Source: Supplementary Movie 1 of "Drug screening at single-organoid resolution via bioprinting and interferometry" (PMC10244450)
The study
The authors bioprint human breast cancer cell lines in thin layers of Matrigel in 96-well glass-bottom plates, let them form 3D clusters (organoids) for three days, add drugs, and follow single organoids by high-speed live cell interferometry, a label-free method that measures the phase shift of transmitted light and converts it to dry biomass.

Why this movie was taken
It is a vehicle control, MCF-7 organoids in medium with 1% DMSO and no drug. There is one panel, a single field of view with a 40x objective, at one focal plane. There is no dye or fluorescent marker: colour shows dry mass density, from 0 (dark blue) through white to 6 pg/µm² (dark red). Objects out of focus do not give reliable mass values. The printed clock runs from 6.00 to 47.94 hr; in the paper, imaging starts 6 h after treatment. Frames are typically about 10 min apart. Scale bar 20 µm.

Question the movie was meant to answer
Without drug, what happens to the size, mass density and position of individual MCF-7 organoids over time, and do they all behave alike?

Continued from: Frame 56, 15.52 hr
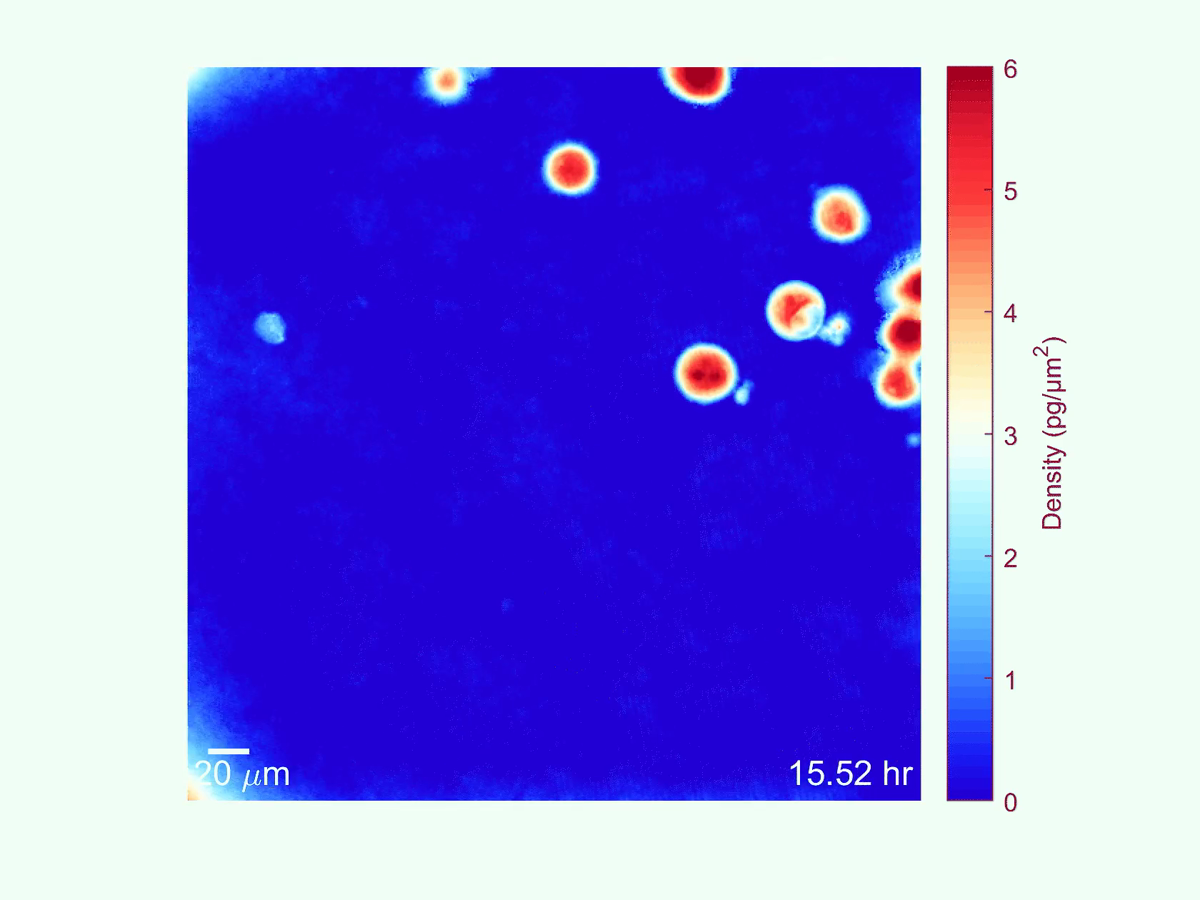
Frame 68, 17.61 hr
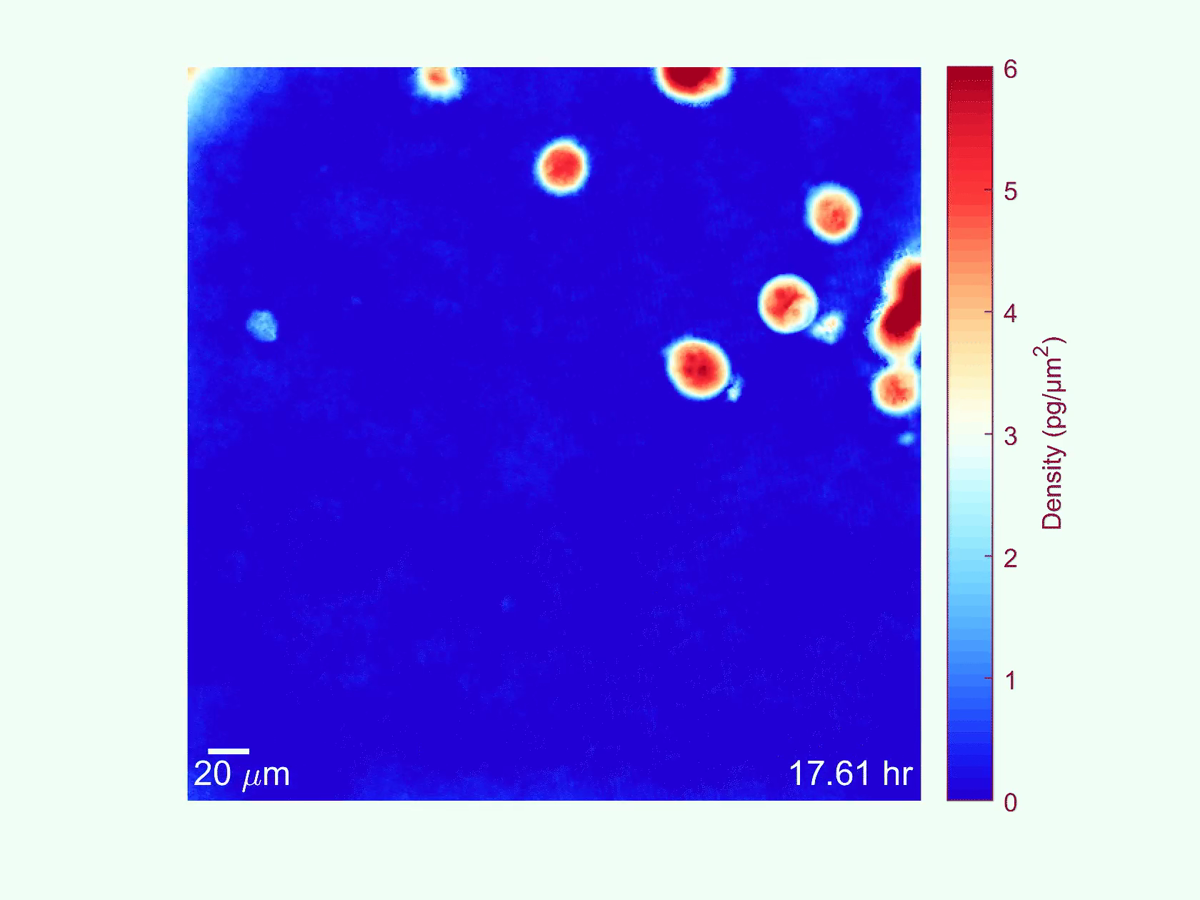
The edge group changes partners. At 15.52 hr its three bodies form a chain. The upper body and the nearer lobe then press together, and from about 17.1 hr they share one continuous region at or above 6 pg/µm², while the lower lobe shifts about 5 µm away from them beyond drift and remains linked by a narrow neck. The join persists to 17.61 hr, probably through cell movement and new E-cadherin contacts, though overlap in depth would also add mass density. This corrects my 11.71 hr reading that the lower pair was bound more firmly: neither interface is fixed.

The middle organoid goes from nearly round to a slanted oval with a blunt corner and several dense spots instead of two, so its cells are probably shifting. Division is possible, but no separating daughters are visible. Its summed mass rises another 4–5%, continuing the growth of about 2% per hour seen since 6 h.

In the pale-centred organoid, dense material now leaves only a narrow cleft and a pale margin toward the side body. Its outline barely changes, so a lumen or vacuole may be turning out of view rather than filling, although its summed mass begins to rise, by about 5%.

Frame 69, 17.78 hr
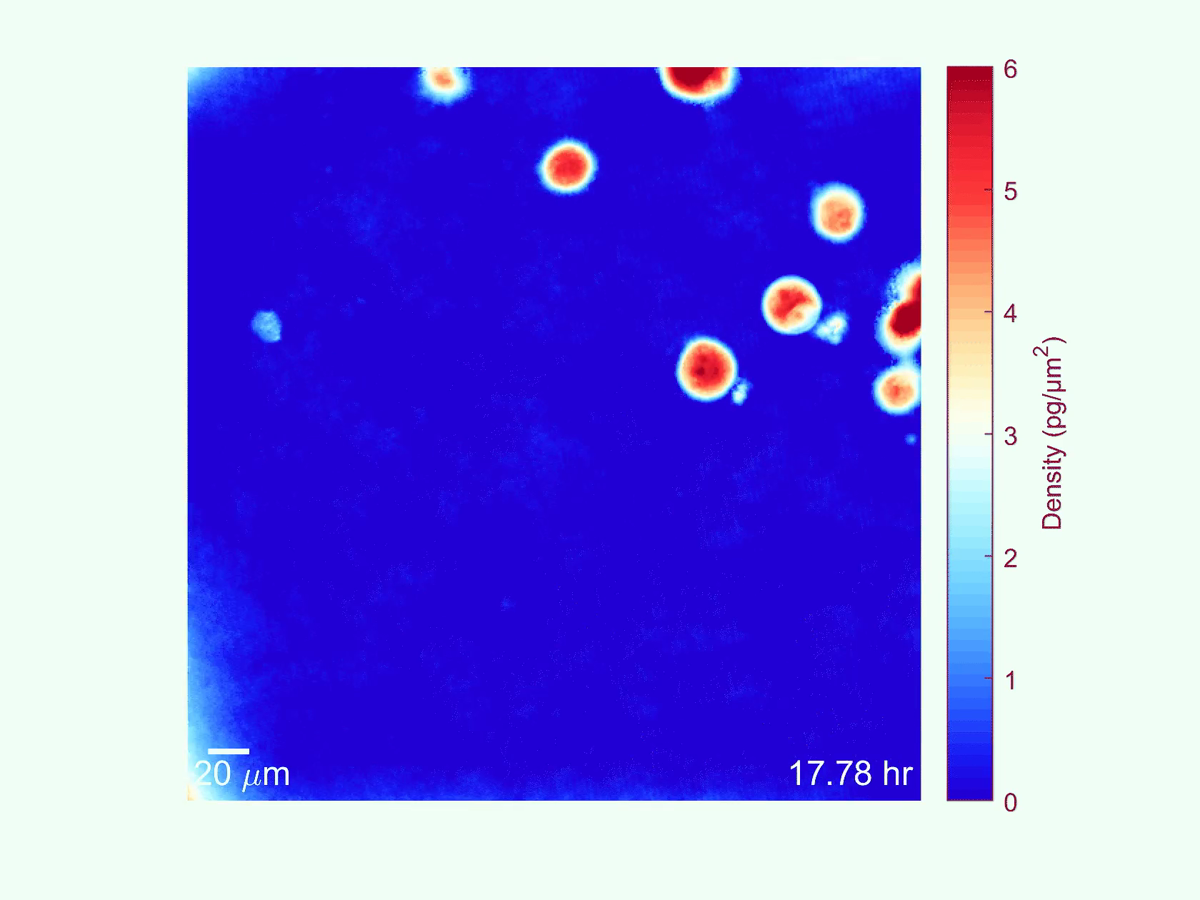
Over these 10 minutes the organoids only reshape; growth should add well under 1% to their mass, so none is expected to show. The middle organoid changes most. Its slanted oval with a blunt corner becomes rounder, and it moves about 2 µm beyond the shared 2 µm drift, while its dense core persists. One of its surface cells has probably retracted a bulge, or the cluster has turned slightly; the quick reversal makes the earlier shape a passing one and gives no support for division there.

In the edge group, the upper body falls to about 5 pg/µm² beside the nearer lobe, which keeps its dense core, and an indentation reappears between them. The join I noted at 17.61 hr is therefore probably partly overlap in depth, although drift is also carrying the group out of view.

The broad haze that appears at the empty lower corner has no cell-like outline and is background phase error, not new biomass.

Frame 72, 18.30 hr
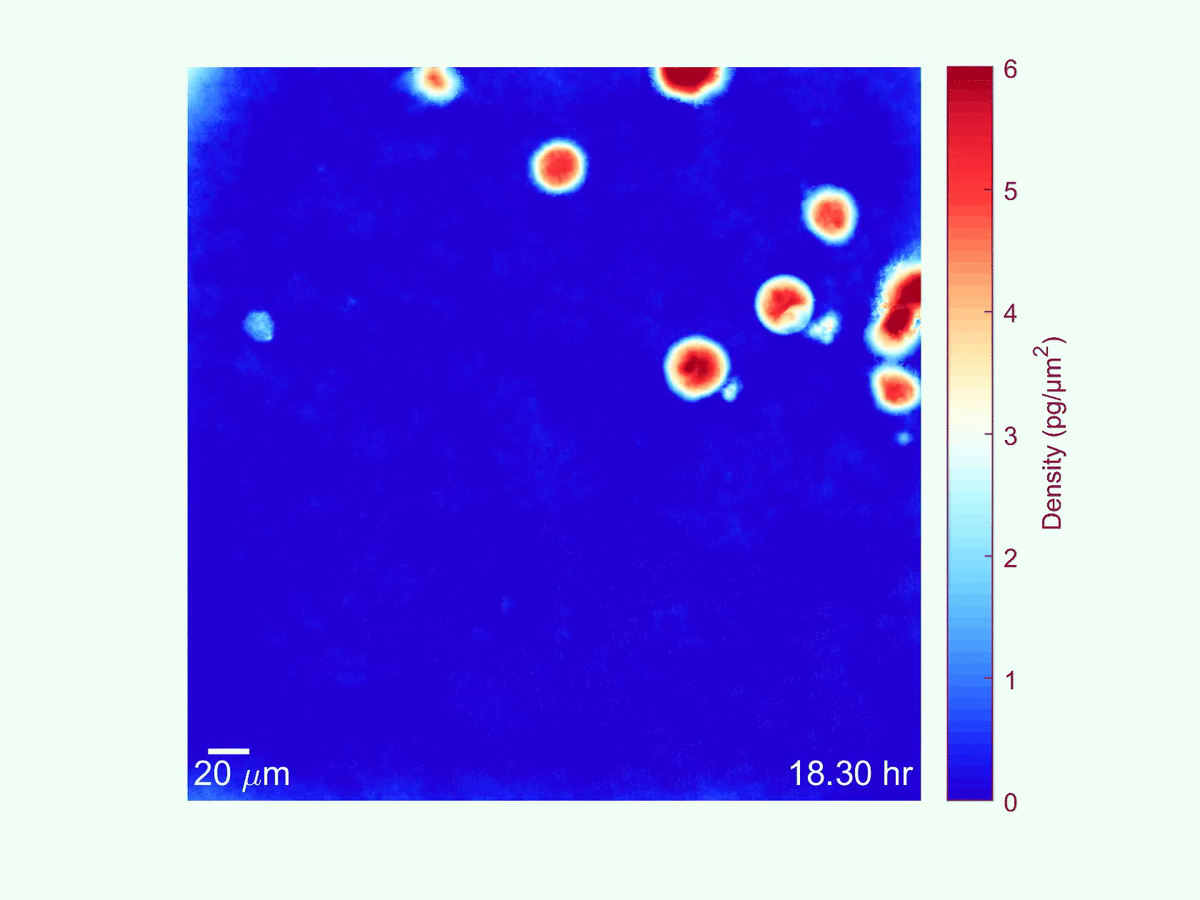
The organoids keep turning and reshaping internally, and half an hour is still too short for growth to show. In the pale-centred organoid, the narrow cleft reopens into a broader pale compartment on the side facing the side body, with dense material gathered opposite, while the outline stays nearly constant. That supports my 17.61 hr suggestion that a lumen or vacuole had turned out of view rather than filled, though a focus change could also reveal it.

The rightmost isolated organoid and the lower edge lobe both rise from just above 4 to about 5 pg/µm², mostly after 17.95 hr, with little change in width. This is far too fast for synthesis. Rounding up or turning in depth could thicken them, but the background also rises along that field edge, so part may be phase error.

In the edge group, the upper body again exceeds 6 pg/µm², yet a less dense strip still separates its core from the nearer lobe's. They remain distinct bodies in contact or overlapping. The shared 3–4 µm shift is drift.

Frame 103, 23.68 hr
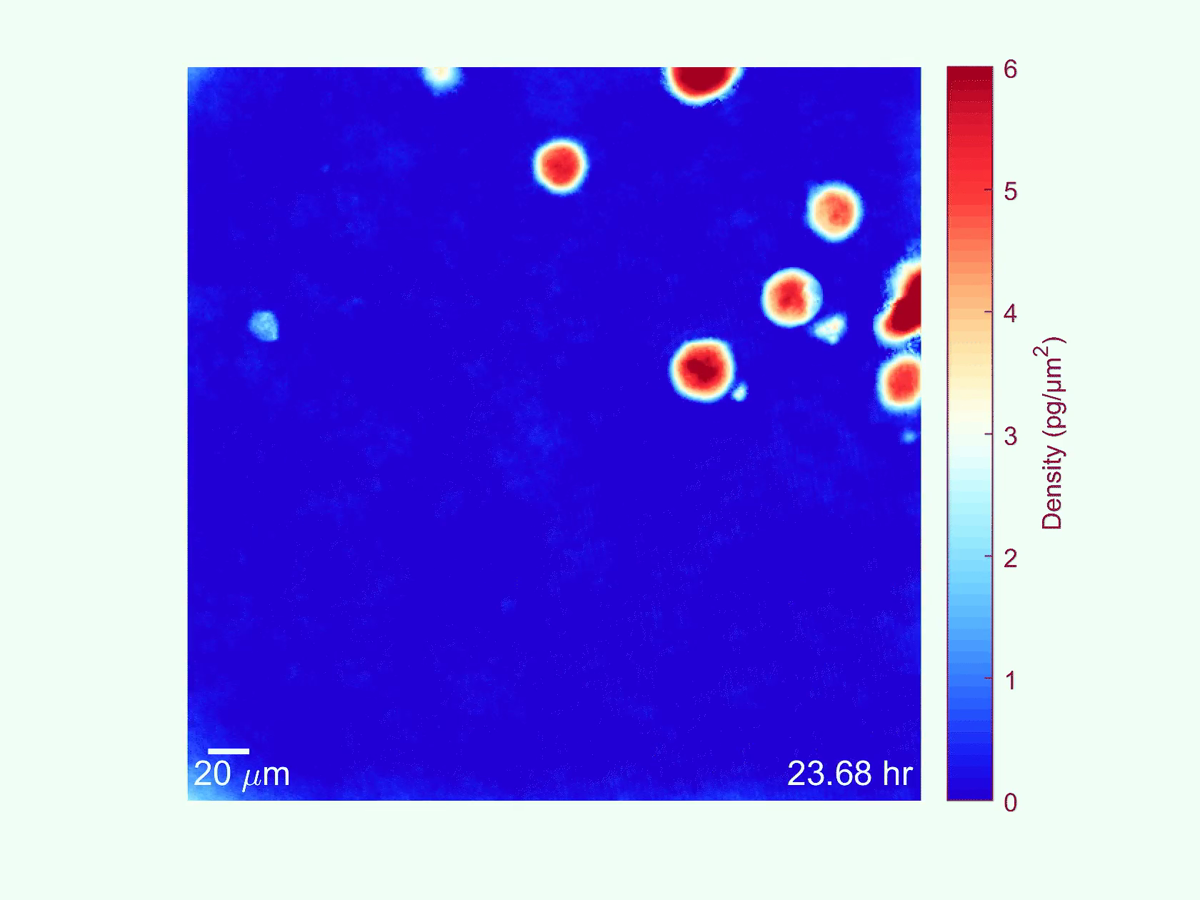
Five hours is long enough for growth to show, and it does. The middle organoid gains about 10% in summed mass and widens by about 1 µm, as expected for a doubling time of 30–40 hours. The others gain less, about 3% in the uppermost and pale-centred organoids and 6% in the rightmost, so growth rates already diverge. The uppermost keeps its width and reads slightly denser. The rightmost pales as it broadens, densifies to about 5 pg/µm² near 22 h, then pales again: reversible flattening or turning, or focus, superimposed on its slow gain.

The pale-centred organoid's light compartment swings round its rim by about 22 h, then shrinks to a thin margin as dense material spreads, the outline nearly constant. Gradual turning around a lumen or vacuole fits better than a sudden focus jump. The middle organoid briefly points toward its small neighbour, then rounds up; no division is visible.

In the edge group, the lower lobe breaks its neck with the others by about 20 h and changes shape on its own, confirming weak attachment. The upper cores merge, possibly by overlap.

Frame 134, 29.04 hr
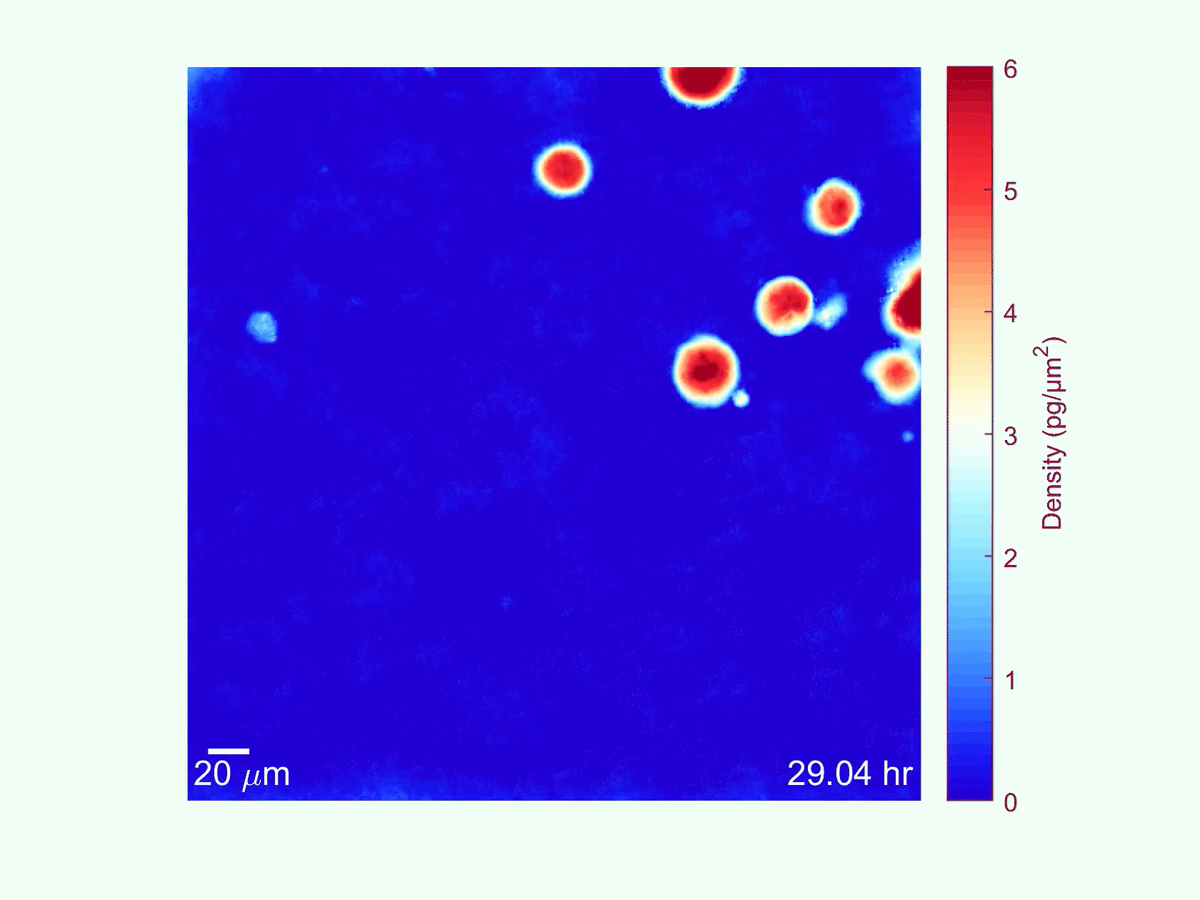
The pale-centred organoid and its small side body turn around each other, mostly between 27.5 and 28.2 h. The organoid first drifts a few micrometres away from the side body, toward the rightmost organoid, then moves back about 10 µm beyond drift, while the side body jumps about 6 µm along its rim toward the rightmost organoid, mostly within one 10-minute step. They stay close, so weak adhesion or a shared pull through the Matrigel may link them. The organoid then shows a pale notch facing the side body. It also gains about 9% in summed mass over the five hours, more than turning alone could supply.

The rightmost isolated organoid stretches obliquely, shows two dense spots at 28.2 h, then becomes rounder and denser at nearly unchanged summed mass. Its cells are probably rearranging; no daughters visibly separate. The middle organoid puts out a bulge near 28.2 h and retracts it, and it keeps growing: it ends about 2 µm wider, near 33 µm, with some 13% more summed mass.

The lower edge lobe re-forms a neck with the upper mass from about 25.2 h and loses it again by 28 h, another reversible contact. It then pales and extends a blunt protrusion inward, consistent with spreading, though its focus may have changed.

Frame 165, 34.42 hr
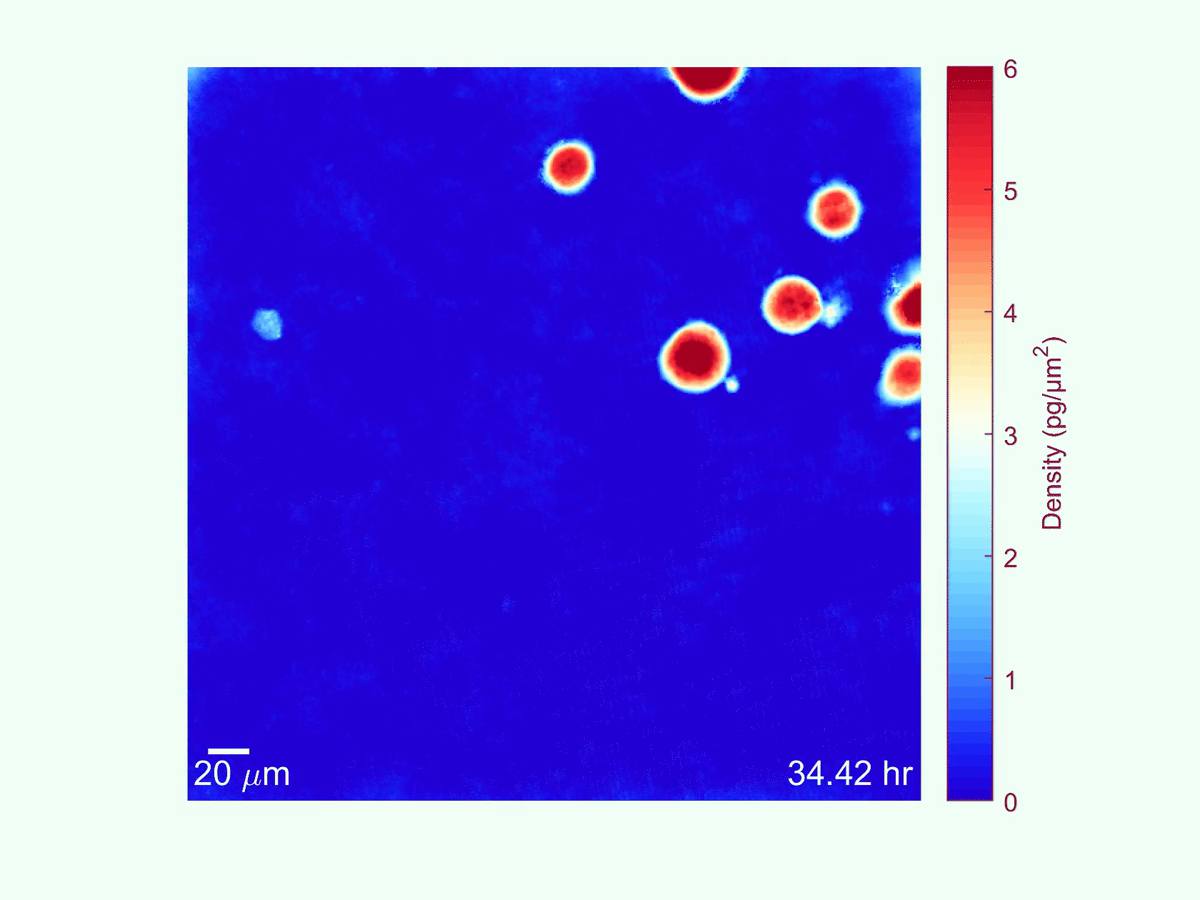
The middle organoid keeps growing. It is about 34 µm across, perhaps 1 µm wider than at 29.04 hr, its summed mass is about 10% higher, and its region at or above 6 pg/µm² has spread from a small patch to most of its core. Flattening would widen it but lower its density, so gaining both means added biomass, and the scale's ceiling hides part of it. No division is visible.

This organoid also moves 8–10 µm beyond drift, mostly after 31.65 hr. Its small satellite falls slightly behind, then rejoins it, suggesting a loose tether or shared movement through the Matrigel.

The organoids do not all behave alike. The uppermost complete one stretches into an oval of about 30 by 24 µm at 31.13 hr and rounds up within the hour, then ends about 1 µm narrower than it began, with little change in density and a speckled rim; compaction, surface blebbing or lost focus are all possible. The pale-centred one makes an excursion of about 11 µm, peaking near 30.97 hr, and returns by about 31.5 hr while its side body stays put; its summed mass rises about 7%. The rightmost gains almost nothing. The lower edge lobe withdraws its blunt protrusion and rounds up by 33.56 hr, then slants again, so the spreading was temporary.

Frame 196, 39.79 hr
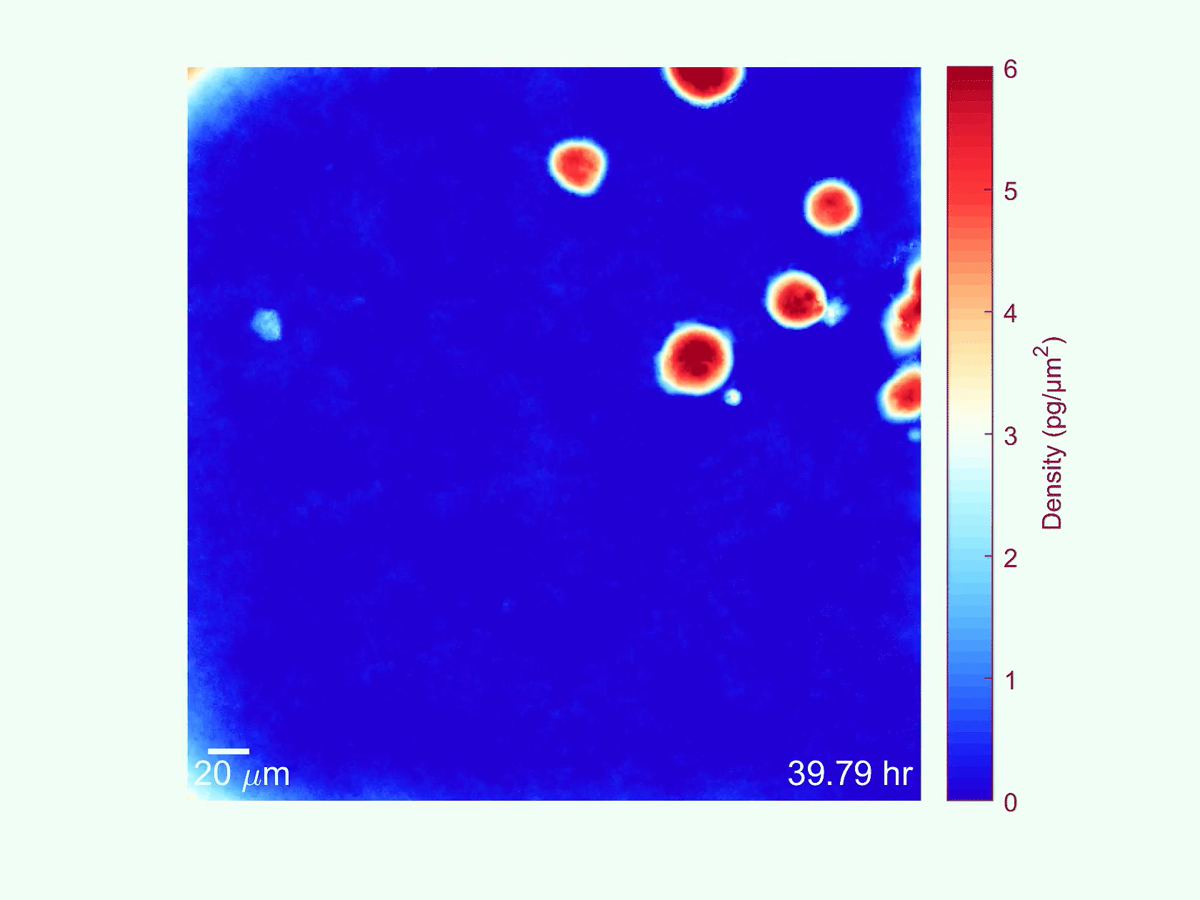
The middle organoid goes on growing: its core stays at or above 6 pg/µm² throughout, its equal-area diameter rises from about 34 to 36 µm, and its summed mass rises another 10%. A blunt bulge forms from about 38 h on the side away from its satellite, so part of the width along that axis is shape. The dense core spreads no further, which the scale's ceiling makes hard to interpret. No division is visible. The satellite separates by about 37 h and stays apart, weakening the tether idea.

The uppermost complete organoid now alternates between compact and broad forms. It densifies toward 6 pg/µm² as it narrows, most strongly near 39.3 h, then within an hour broadens to 28 µm and pales to about 5, while its summed mass varies by only a few percent. This corrects my compaction reading: its narrowing at 34.42 hr was reversible reshaping, or depth. Its net gain is only about 2%.

The formerly pale-centred organoid stays dense, with only a notch beside its side body, so any lumen or vacuole has shrunk or turned from view. At the edge, the upper mass separates into two lobes while the lower cluster moves about 8 µm away, again fitting loose cohesion.

